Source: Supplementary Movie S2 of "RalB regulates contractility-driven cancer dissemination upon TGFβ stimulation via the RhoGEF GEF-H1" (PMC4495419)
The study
The authors use A549 human lung adenocarcinoma cells, treated with TGFβ to induce epithelial-mesenchymal transition, to study how such cells invade a surrounding matrix and what part the Ral and Rho GTPase pathways play.

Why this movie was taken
It is a close view of TGFβ1-treated A549 cells in the Circular Invasion Assay. Cells are seeded on glass around a stopper; removing it leaves an empty space, and 50% Matrigel is laid over the cells and fills that space. Cells thus adhere to glass below and face gel above and in front. TGFβ was routinely given (2 ng/ml) for at least 7 days. Single panel, grey-scale transmitted light (looks like phase contrast), no fluorescent marker and no untreated control in this movie. The densely populated side at the left is presumably the edge of the starting monolayer. One image every 60 min for 41 h (41 frames); no clock printed. Scale bar 40 µm.

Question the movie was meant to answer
How do TGFβ-treated cells and the matrix around them behave over time in this assay?

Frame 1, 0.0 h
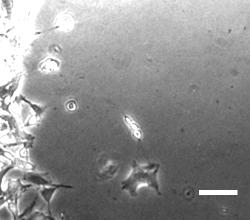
The cells are A549 lung carcinoma cells that TGFβ has pushed through epithelial-mesenchymal transition. In other work, this programme weakens E-cadherin junctions and builds up vimentin, actin stress fibres and integrin adhesions, often with more matrix protease. Here the cells grip glass below and meet Matrigel, a laminin and collagen IV gel, above and ahead. To advance, a cell must extend actin-driven protrusions, anchor them, and pull its body forward with actomyosin, while squeezing through, deforming or digesting the gel. Rho, largely through ROCK, sets contractility; Ral proteins act partly through the exocyst, which delivers membrane and cargo. The film probes how cells and gel change each other.

At the start, invasion has barely begun. The monolayer edge is ragged rather than a smooth epithelial sheet: spindle-shaped and triangular cells are separated by gaps, and one sends a thin process well into the free space. A few isolated cells lie ahead, probably left behind when the stopper came out. One is star-shaped, its edges curving inward between pointed corners, as expected of a contractile cell pinned at discrete adhesions; others are rounded, so weakly attached, dying or dividing. The gel looks nearly uniform, with no visible tracks or distortion, giving a baseline for later remodelling.

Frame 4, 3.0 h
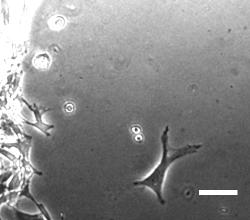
The isolated star-shaped cell has polarised and begun to crawl, while the monolayer edge only probes. The star resolves into a triangle by 1 h. The corner farthest from the monolayer then splits into two arms, one running parallel to the monolayer edge and one pointing away from it, while the opposite corner stretches into a long tail toward the monolayer that shortens by roughly 20 µm between 2 and 3 h. That order fits actin-driven extension and new adhesions in front, then release of rear adhesions under actomyosin tension, probably Rho/ROCK-dependent. The third corner stays put as an anchor. The forked front suggests two competing leading edges.

At the edge, the long process holds for an hour, then withdraws by 2 h without drawing its cell forward, presumably because it never anchored firmly. A neighbouring cell's broad tip splits into two prongs, but the front gains little ground.

The elongated refractile cell becomes two small round bodies; division, or two weakly attached or dying cells drawing in, would both fit. No tracks or distortion are visible in the gel, which does not exclude local digestion or movement along the glass beneath it.

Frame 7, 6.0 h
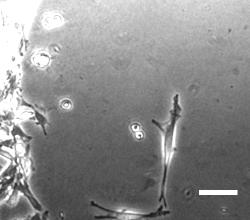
The isolated cell drops one of its two leading arms and turns into a long spindle. The arm pointing away from the monolayer thins and is gone by 6 h, while the other gains ground faster each hour, about 35 µm in all, carrying the cell roughly parallel to the monolayer edge. The tail facing the monolayer shrinks to thin prongs at 4 h and is gone by 5 h; the remaining corner extends about 14 µm by 4 h, becomes the new rear, and draws in about 9 µm by 6 h. Stretching from about 80 to 119 µm suggests that the front advances faster than rear adhesions release. A new side arm toward the monolayer is still out at 6 h, so the contest is not over.

A second spindle cell enters from 4 h and its end reaches the first cell's tail by 5 h. Contact might prompt that tail's release, but following a shared path is equally possible.

A dark smudge appears at 5 h close to where the lost tail had gripped. It could be strained gel or a remnant torn off the cell.

At the edge, the two-pronged cell contracts at 4 h, then respreads without leaving, so the front still stalls. The small round pair never spreads, which makes weakly attached or dying cells likelier than healthy daughters.

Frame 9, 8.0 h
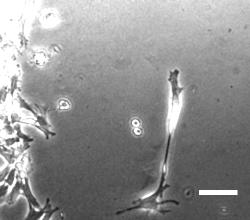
The leading cell commits to one direction, and the second cell turns in behind it. The leader's side arm facing the monolayer shortens by 7 h and is gone by 8 h, while the remaining front becomes blunt and speeds up, gaining roughly 7 µm and then 19 µm. The thick cell body follows, leaving a thin, straight tail probably under actomyosin tension.

The second cell withdraws its far arms, shifts toward the first and bends a process up along the tail's line, keeping side branches lower down. It may be using the leader as a guide, following altered matrix or being towed through adhesion; their boundary is too unclear to decide.

At the monolayer edge, forked tips gain only about 10 µm and no cell detaches. The gel now begins to give: the small round pair, still unspread and not touching the leader, is carried about 5 µm in the leader's direction, and the gel toward the monolayer moves about 1 µm the same way, while specks on the far side hold almost still. Traction from the leader, passed through the gel, is the likeliest cause. The dark smudge beside the tail persists.

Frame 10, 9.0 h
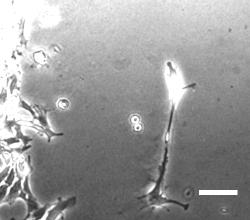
The leader now hauls its body up behind its front. The body's rear advances about 30 µm but the tip only about 9 µm, so the cell shortens and thickens into a highly refractile mass, as expected if actomyosin contraction (probably Rho/ROCK-driven) outpaces protrusion. The blunt front narrows, while a spike on the side away from the monolayer grows to about 15 µm. I called the leader committed too soon: it is probing sideways again.

Its tail keeps its length, and the refractile node at its end moves forward about 33 µm. The second cell's process lengthens to stay with that node, while its body shifts only slightly and its arm toward the monolayer shortens. This favours towing through a cell–cell attachment, though active extension along the same path would look similar.

The gel shows no clear new track, but it is being pulled. In this same hour the nearby round pair is carried about 4 µm in the leader's direction and the gel beside and behind the cells about 1 µm, less farther away, as expected if the contraction strains the matrix.

At the monolayer edge, a broad process lower down advances roughly 18 µm and the forked tip gains about 9 µm, but neither cell visibly detaches.

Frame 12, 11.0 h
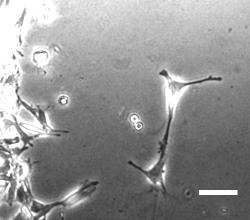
The leader switches direction and stalls while the second cell closes in. Its side spike grows about 23 µm by 10 h, then only 3 µm more, while the old front forks and pulls back. The refractile body also spreads back toward its tail by 11 h, as if protrusions are now pulling against the link behind.

The second cell's body rises roughly 16 µm in the first hour, more slowly afterwards, and its rear arm withdraws about 27 µm between 10 and 11 h, probably by adhesion release. The bodies draw closer as the link shortens. One-way towing, which I favoured, fits less well than shared tension or active crawling by the follower.

At the monolayer edge, the broad process advances about 29 µm on a narrowing stalk, its tip splitting by 11 h. This is the strongest advance from the edge so far, but it has not detached. Faint streaks spread beneath the second cell, and the gel there creeps about 2 µm toward it in the two hours. Strained gel therefore fits, though retraction fibres could contribute.

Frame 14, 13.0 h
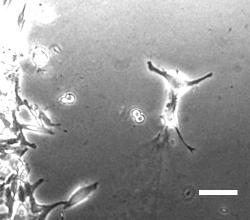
The second cell catches the leader, mainly through its own crawling, and the gel is dragged along. By 12 h it sends short prongs up beside the link and pulls in its monolayer-facing arm. Its rear then jumps about 45 µm between 12 and 13 h, probably by adhesion release and actomyosin contraction. The leader's body rises much less, its side arm shortens by about 12 µm, and its older front extends about 17 µm: the switch I described has reversed.

In the hour of the jump, the gel behind the pair moves about 3 µm after it, the untouched round pair about 4 µm, gel nearer the monolayer about 1.5 µm and gel beyond the leader hardly at all. That fall with distance is what traction through a continuous gel predicts. A fan of blurred streaks converges on the retreating rear, so strained gel is the best reading, with retraction fibres or out-of-focus processes possible in addition. A new curved process also probes backward.

At the monolayer edge, the lower advance stalls. A small break at its stalk by 12 h suggests I mistook a separate or nearly separate spindle cell for a process. The upper prong withdraws about 10 µm, leaving a speck near its old tip, perhaps adhesive membrane.

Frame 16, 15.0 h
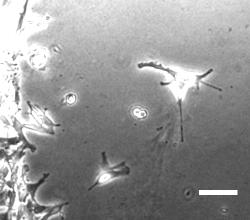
The lower spindle cell breaks clear of the monolayer and begins invading alone, confirming it was separate or nearly so at 13 h. Its narrow front fans out by 14 h, gaining about 18 µm. Its rear then jumps roughly 22 µm, leaving a gap of about 25 µm behind it, while the body becomes compact and refractile. That sequence fits protrusion, anchorage, then adhesion release under actomyosin contraction. By 15 h the front divides into prongs and a side arm appears, so its direction is not yet settled.

The follower draws up against the leader until their bodies can't be separated, although fusion isn't shown. Its backward process swings in and straightens by 14 h; its tip then stays put while the body rises, stretching it about 7 µm, which suggests an anchored tail under tension.

The gel the follower left behind now recoils, moving about 2.6 µm back, away from the pair, in two hours. That is much of the pull seen in the previous hour, so part of the earlier displacement was elastic. The streaks and dark specks nevertheless remain. They may be gel still held under the tail's pull, gel that has yielded, or deposited cell remnants.

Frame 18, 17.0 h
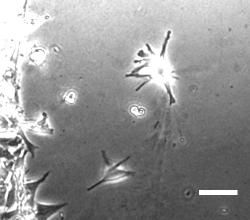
The joined pair releases its long tail and turns back toward the monolayer. The tail tip recoils about 40 µm by 16 h while a single thick arm gives way to a fan of prongs, some with swollen tips. The outward-facing process then withdraws about 30 µm by 17 h, as the bodies shift roughly 20 µm toward the fan and an upper arm lengthens. Many competing protrusions under strong contraction would fit; each cell's share can't be separated.

The gel's load shifts with these moves. Close to the pair, the round bodies nearby are pulled about 3 µm toward it by 16 h, and an elongated speck below turns steeper and moves about 5 µm the same way. Farther behind, where the tail let go, the gel relaxes another 2.5 µm away from the pair by 17 h, and the streaks realign beneath its lower process. Matrix still under traction explains this better than a fixed scar alone; remnants may also remain. A faint new line trails the withdrawn outward process.

The lone spindle cell respreads, gaining about 10 µm in front by 16 h, but its rear stays anchored. At the monolayer edge, the forked cell contracts, then partly respreads without leaving.

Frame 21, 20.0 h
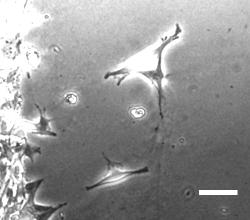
The joined pair replaces its many probes with a few long arms pulling in different directions. By 18 h the fan gathers into two thicker arms, which become one broad-ended arm by 19 h, advancing about 21 µm toward the monolayer overall. The opposite upper arm also gains about 11 µm, so the "turn back" I described is only partial. A flatter, three-armed body now appears beside the refractile one; probably the two cells are becoming distinguishable again.

A thin, beaded process reaches outward about 35 µm at 18 h, near the earlier faint line, then shrinks to a stub by 19 h. Brief re-extension along an old track would fit. Meanwhile the gel streaks fade, and the elongated speck turns compact and slips about 4 µm away from the pair by 19 h, even as the lower process re-extends toward it. The gel behind eases about 2.5 µm the same way over the three hours, a slow recoil that fits partial release of traction in a viscoelastic gel.

The lone spindle cell resolves its contest: one prong disappears by 19 h while another gains about 14 µm, then stalls against a still-anchored rear. The edge cells respread or withdraw without detaching.

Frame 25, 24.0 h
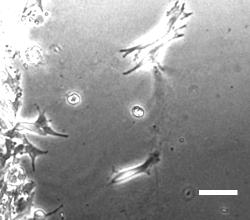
The joined pair gives up its old anchorage and crawls away from the earlier streaks. Its lower process shortens about 13 µm by 21 h and is gone by 22 h; the arm toward the monolayer is then pulled in and replaced by several short prongs. The opposite end frays into a brush and advances nearly 30 µm between 22 and 24 h, which fits rear release followed by protrusion in front.

Where the process lay, a broad dark band remains for two hours. A gel groove or still-strained matrix seems likely, though an out-of-focus process could contribute. A nearby speck follows the withdrawing process about 6 µm by 22 h, then slips back about 4 µm by 24 h, as elastic traction would predict.

The lone spindle cell finally releases its rear, which jumps roughly 16 µm between 22 and 23 h. Its front then turns about 13 µm along the old streaks, probably guided by altered matrix or deposits, although chance isn't excluded. At the monolayer edge, the forked cell extends about 11 µm while the lowest processes withdraw; none detaches.

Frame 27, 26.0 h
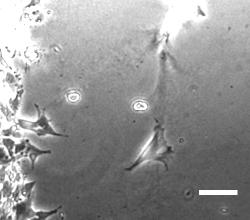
The joined pair pulls hard on the gel as it leaves, while the lone spindle cell advances along the old streaks. The pair draws in its monolayer-facing prongs, then its rear retreats about 30 µm between 25 and 26 h, probably as adhesions release under contraction; much of it has left view. In that hour the dark band behind it is dragged about 8 µm after it, the nearer round body about 6 µm, and gel toward the monolayer and farther back about 2 µm, while gel on the far side moves about 1 µm and a fixed speck holds still. This is gel traction falling with distance, not drift. Branched streaks emerge where the rear lay and run on into the band.

The lone cell's front gains about 11 µm in the first hour and at least 13 µm in the second, reaching the speck that marked the pair's earlier anchorage; that speck has itself moved about 7 µm toward the pair. Its rear closes up about 20 µm. Guidance by altered matrix is strengthened, though a second arm grows sideways by 25 h and forks, opening the spindle into a triangle, so protrusion is not confined to the track.

At the monolayer edge, cells reshape without detaching.

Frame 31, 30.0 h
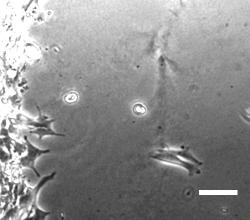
The gel springs back as the pair leaves, and the lone cell abandons the streaks for a course away from the monolayer, so the guidance I favoured at 26 h was at most brief. Between 26 and 28 h the band behind the pair slips back about 4.5 µm, gel toward the monolayer about 2.3 µm and gel farther back about 3 µm, with more to follow; the nearer round body returns about 3 µm. This partial recoil shows stored elastic strain. The long streaks survive and slide with the gel, keeping their pattern, so they belong to the gel rather than to fibres fixed on glass. A faint trail marks the pair's exit. It is out of view by 30 h, when a refractile cell margin shows briefly at the outer border; whether it belongs to the pair is unknown.

The lone cell's track-directed arm withdraws about 14 µm by 27 h, and a lower arm is gone by 28 h. The outward-facing arm gains roughly 10 µm an hour until 29 h, then slows. Only after 28 h does the monolayer-facing arm pull in, by over 20 µm, giving a compact spindle; front extension followed by contractile rear release would fit. The speck it had reached slips back about 7 µm, mostly after the arm had withdrawn, so general recoil explains it at least as well as dragging.

At the monolayer edge, a lower cell extends a thick process about 20 µm after 27 h while its neighbour below withdraws; none detaches.

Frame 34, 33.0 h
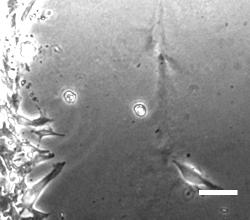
The lone cell turns obliquely away from the monolayer and resolves its forked front into one leading edge. Its rear advances roughly 17 µm by 31 h, then about 8 µm more by 32 h, then barely moves. The front keeps advancing, and its prongs merge by 33 h, stretching the cell into a thicker spindle. Early contractile release followed by renewed protrusion would fit. A speck beside it shifts about 10 µm in the same direction, and the gel in its wake moves about 3–4 µm between 31 and 33 h, so this cell strains the matrix too. A dark smudge marks its old rear.

The upper gel is still being loaded although the joined pair is out of view. The streaks straighten into two faint lines and shift about 6 µm toward where the pair left, most of it in one hour between 31 and 32 h. A dead scar would not move that way; continued pulling by cells outside the field would.

At the monolayer edge, the lower cell's thick process gains about 9 µm by 31 h, pauses, then broadens and swings sideways. The three-armed neighbour trades its lower arm for a second forward prong. Faint arcs cross the gel ahead of these tips, as they have since about 24 h; they could be strained matrix, but their even, curved spacing could also be defocus rings. Neither cell visibly detaches.

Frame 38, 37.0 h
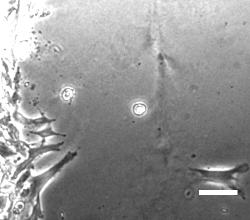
The lone cell keeps travelling but loses its single front. Its tip broadens by 34 h while the rear hardly moves, then swings until the cell points almost straight away from the monolayer. The rear advances about 18 µm overall, mostly between 34 and 36 h, so adhesion release again lags protrusion. By 36 h the front splits, and one prong then lengthens about 15 µm, so the resolution I described at 33 h was temporary. The sides bow inward between three anchored ends, as expected under actomyosin tension. A speck beside it follows about 5 µm while a ring-shaped one stays put, which favours local matrix traction over drift.

At the monolayer edge, the lower cell's thick process pauses until 34 h, then gains roughly 17 µm as its base widens. Above it, short processes give way to a long, forked spindle. A three-armed cell's lower arm now reaches or overlies that spindle, though a junction can't be inferred. None detaches.

Faint lines ahead of these tips weaken, while the upper streaks persist.

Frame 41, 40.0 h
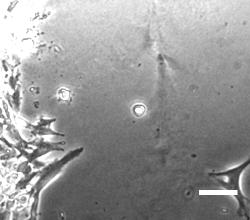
The lone cell keeps crawling outward while its forked front opens into two diverging arms. Its rear advances about 9, then 6, then 5 µm per hour as the lower arm lengthens roughly 20 µm; the upper arm leaves view. Deeply inward-curved sides suggest contractile tension between anchored ends. The speck that had followed it moves only about 1 µm more and then stops, and the gel farther back eases about 2 µm toward the monolayer, as if the cell's pull there has faded once it moved on.

At the monolayer edge, the uppermost process-bearing cell draws in, becomes a refractile ball by 39 h, then respreads by 40 h. Mitosis is possible, but no two daughters are resolved, so contraction and respreading also fits. Its three-armed neighbour loses the lower contact by 39 h, so any link was brief. The lowest process thickens and accelerates, gaining about 9 µm, without detaching.

The upper streaks persist and now hardly move, as a yielded gel, deposits or a steady pull from outside the field would all allow. Without an untreated control, this movie can't attribute these behaviours to TGFβ.

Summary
TGFβ-treated A549 cells move by extending protrusions, anchoring them and, later, releasing their rear, probably under actomyosin tension. Competing protrusions repeatedly reset their direction. An isolated star-shaped cell polarises by 3 h and becomes a long spindle by 6 h. A second cell joins its tail (5–9 h), crawls up the link and meets it by 15 h. The pair releases its tail by 16 h, probes with many prongs (17 h), gives up its lower anchorage by 22 h and leaves view by 30 h. A lower spindle cell separates from the monolayer by 15 h, briefly follows the pair's streaks (24–26 h), then turns outward and reaches the far side by 40 h. Most monolayer-edge cells extend and withdraw without leaving. The gel is dragged toward the moving cells from about 7 h, most strongly when a rear lets go (12–13 and 25–26 h), and partly recoils afterwards. Streaks converge on the follower's rear by 13 h; a later set persists at 40 h.

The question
The movie largely answers it. Elongated cells invade singly or as a loose pair, with unstable polarity and delayed rear release (9, 17, 26 and 40 h). They also deform the matrix. Between 25 and 26 h the gel just behind the pair moves about 8 µm after it and gel farther away 1–2 µm, while fixed specks hold still. Over half of that 8 µm recovers by 28 h. Behind the follower, gel pulled in by 13 h eases back about 9 µm by 22 h. The late streaks slide with the gel, so they are part of it rather than fibres fixed to glass. What remains at 40 h could be yielded gel, digestion, deposits or pulling from cells out of view; the upper gel was still being pulled at 32 h. In other work Matrigel held under strain relaxes slowly toward zero stress [PMC7612859], which would let a long pull leave a lasting offset. Without depth information, migration along the glass can't be separated from invasion through gel. This movie has no untreated cells, but in the paper's companion movies untreated cells keep a more compact edge, and streaks in collagen are prominent around treated cells only. Treated cells given the ROCK inhibitor Y27632 still disperse, so ROCK-driven contraction is not needed for every step of spreading outward.

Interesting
First, a thin link couples two cells at 9 h, and the follower later closes on the leader. Residual adhesion, towing or shared-path guidance could explain this; coupling is moderately likely, its mechanism uncertain. Cutting the link with a laser and imaging cadherins would test it.

Second, the unspread round pair is carried about 29 µm along the migrating cells' path between 3 and 26 h, 18 µm of it after 9 h, then returns only 3 µm by 40 h. Its hourly steps follow those of the gel around it, so it probably acts as a passive strain marker and suggests partly lasting deformation. Confidence is moderate: the other round body also wanders, and off-view pulling continues. Embedded beads, with ROCK inhibition or cell lysis, would separate active pull from lasting strain.

Third, edge cells probe for 40 h, yet only one clear departure is seen. Neighbour adhesion may limit escape more than protrusion does; confidence is moderate, from one field. Disrupting cadherins or ablating neighbours, while counting departures, would test this.

